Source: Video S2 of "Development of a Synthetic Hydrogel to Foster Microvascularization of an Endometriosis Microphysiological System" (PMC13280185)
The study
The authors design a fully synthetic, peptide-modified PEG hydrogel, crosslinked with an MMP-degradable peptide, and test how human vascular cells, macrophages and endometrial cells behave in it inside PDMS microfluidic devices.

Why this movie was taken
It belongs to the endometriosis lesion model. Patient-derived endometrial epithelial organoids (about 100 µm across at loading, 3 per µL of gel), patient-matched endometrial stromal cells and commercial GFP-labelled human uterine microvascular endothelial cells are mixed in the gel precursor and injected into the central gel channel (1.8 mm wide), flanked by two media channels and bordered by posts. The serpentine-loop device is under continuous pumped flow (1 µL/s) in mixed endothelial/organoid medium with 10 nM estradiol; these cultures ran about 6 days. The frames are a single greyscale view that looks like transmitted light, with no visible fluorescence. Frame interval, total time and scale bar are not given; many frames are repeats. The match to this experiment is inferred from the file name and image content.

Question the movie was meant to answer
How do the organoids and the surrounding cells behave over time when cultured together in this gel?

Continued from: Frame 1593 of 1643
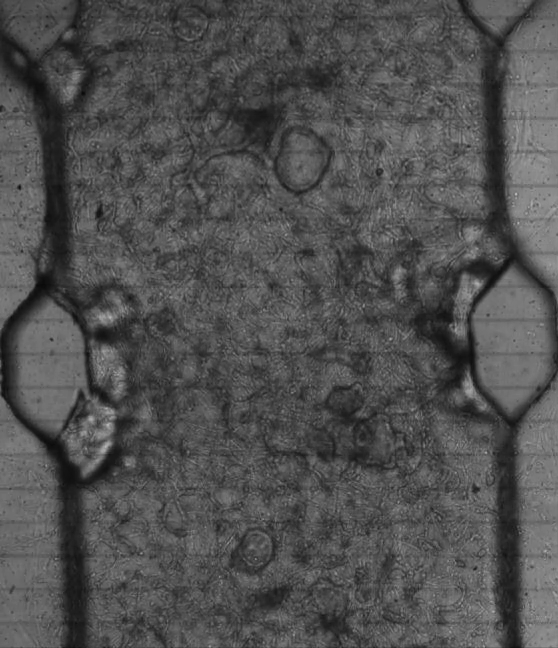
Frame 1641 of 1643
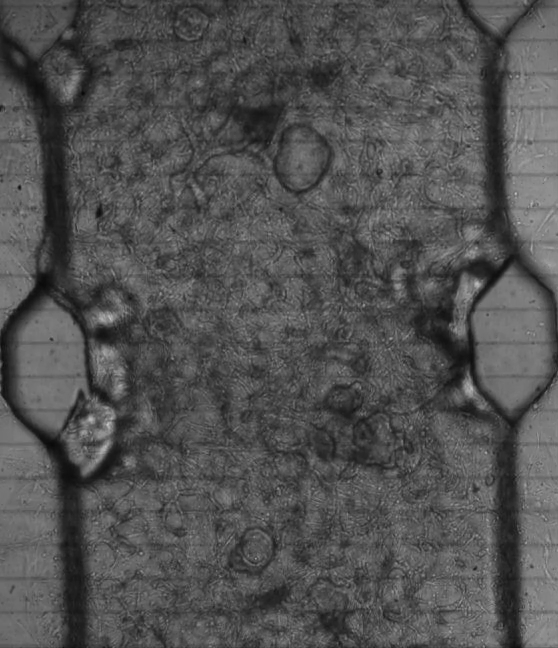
The culture ends in its divided state, with sealed cysts beside a collapsed organoid that surrounding cells still appear to tether. The line from the post defect becomes clear again gradually and persists toward the remains of the middle organoids, while strands still fan from the dark core. The line had only dimmed and the chip was not disturbed, so the stromal release I considered is unlikely; slow focus drift or renewed tension could explain the clearer view. Sustained stromal pull is likely, though a strained gel fold remains possible and no lumen supports an endothelial cord.

The large cyst keeps its recent width, lengthens slightly and becomes smoother, so its growth was probably real and its epithelium still holds fluid. The small middle cyst stays dark and angular even now, making partial collapse more plausible. The small lower ring remains a closed, rounded cyst.

Between the organoids, the gel is filled with fine, locally parallel streaks, as expected of elongated cells aligned with their neighbours. In the adjacent media channel, more slender cells become distinct toward the end, in changing orientations, consistent with spreading and crawling; their identity is unknown. The gel never contracts in bulk, and vessels remain unresolved without the GFP signal.

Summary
Endometrial epithelial organoids share an MMP-degradable gel with stromal and endothelial cells, which must grip its peptides and probably cut its crosslinks to spread. No times are given, so I use frames. The chip is disturbed near 271, 559, 778, 1060 and 1354, mostly about 290 frames apart; if this is daily handling, one frame is about 5 minutes and the movie about 5.7 days, but that is a guess. At frame 1 the single cells are round and organoids few and compact. Bubbles at the gel border vanish soon after frame 73. By 269 several organoids swell and the single cells begin to lose their rounded look; by 481 they form a streaked texture. Organoid fates then diverge. The large upper cyst swells until about 556, holds its size until about 1130, then grows again and ends at roughly twice its starting width at 1641, probably through luminal fluid and proliferation. A small lower ring also widens, by about two thirds, from 557 to 1641. The lobed neighbour of the large cyst loses its shape by 481, is angular and stranded by 781, and has a dark core by 989. The lowest cyst, closed at 565, loses its wall between 781 and 989. A line from the post defect is distinct by about 1100 and still present at 1641, while the small middle cyst ends dark and irregular. Slender cells occupy the adjacent media channel from before 269, and one cell there appears to divide at about 1273–1290.

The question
The movie answers this partly. Organoids persist and some grow as closed cysts (frames 1, 269, 1273, 1641), while others collapse or are remodelled (481, 781, 989), so one gel supports more than one outcome. Surrounding cells go from round to spread and streaked (1, 481, 781) and end in locally parallel streaks (1641), apparently opening the matrix. Any pulling is probably local, because the gel stays attached and keeps its width to within about 2%. The movie does not show which cells are stromal or endothelial, whether vessels form, or whether MMPs, flow or estradiol cause these changes. Repeated refocusing limits the reading of small cysts, and with one field and no controls, how typical these fates are remains unknown.

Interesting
First, neighbouring organoids part ways: one cyst inflates, pauses and inflates again while the one beside it condenses (481–1641), and lower down a small ring grows while the cyst below it is lost. This could reflect epithelial sealing, stromal contact or cell death. I am confident of the divergence, not the cause. Test it with E-cadherin, ZO-1, vimentin and cleaved-caspase staining, and forskolin swelling to test fluid secretion.

Second, strands fan from the condensed organoid, and a line links the post defect to the middle organoids (1273, 1641). Stromal cells may align along shared tension, perhaps focused by the defect; a gel fold or endothelial cord is possible. Confidence is moderate. Track embedded beads, image GFP and actin, and add blebbistatin or an MMP inhibitor.

Third, slender cells spread beside the gel (first by about 262, many by 1641), and one rounds up, becomes two and flattens (1273–1290), suggesting that emigrant or spilled cells colonise the channel and divide there. Round cells already lay there early, so spilling is at least possible. I am confident they are attached cells and fairly confident of the division, but not of their origin. Label each population before loading and follow the border in three dimensions.

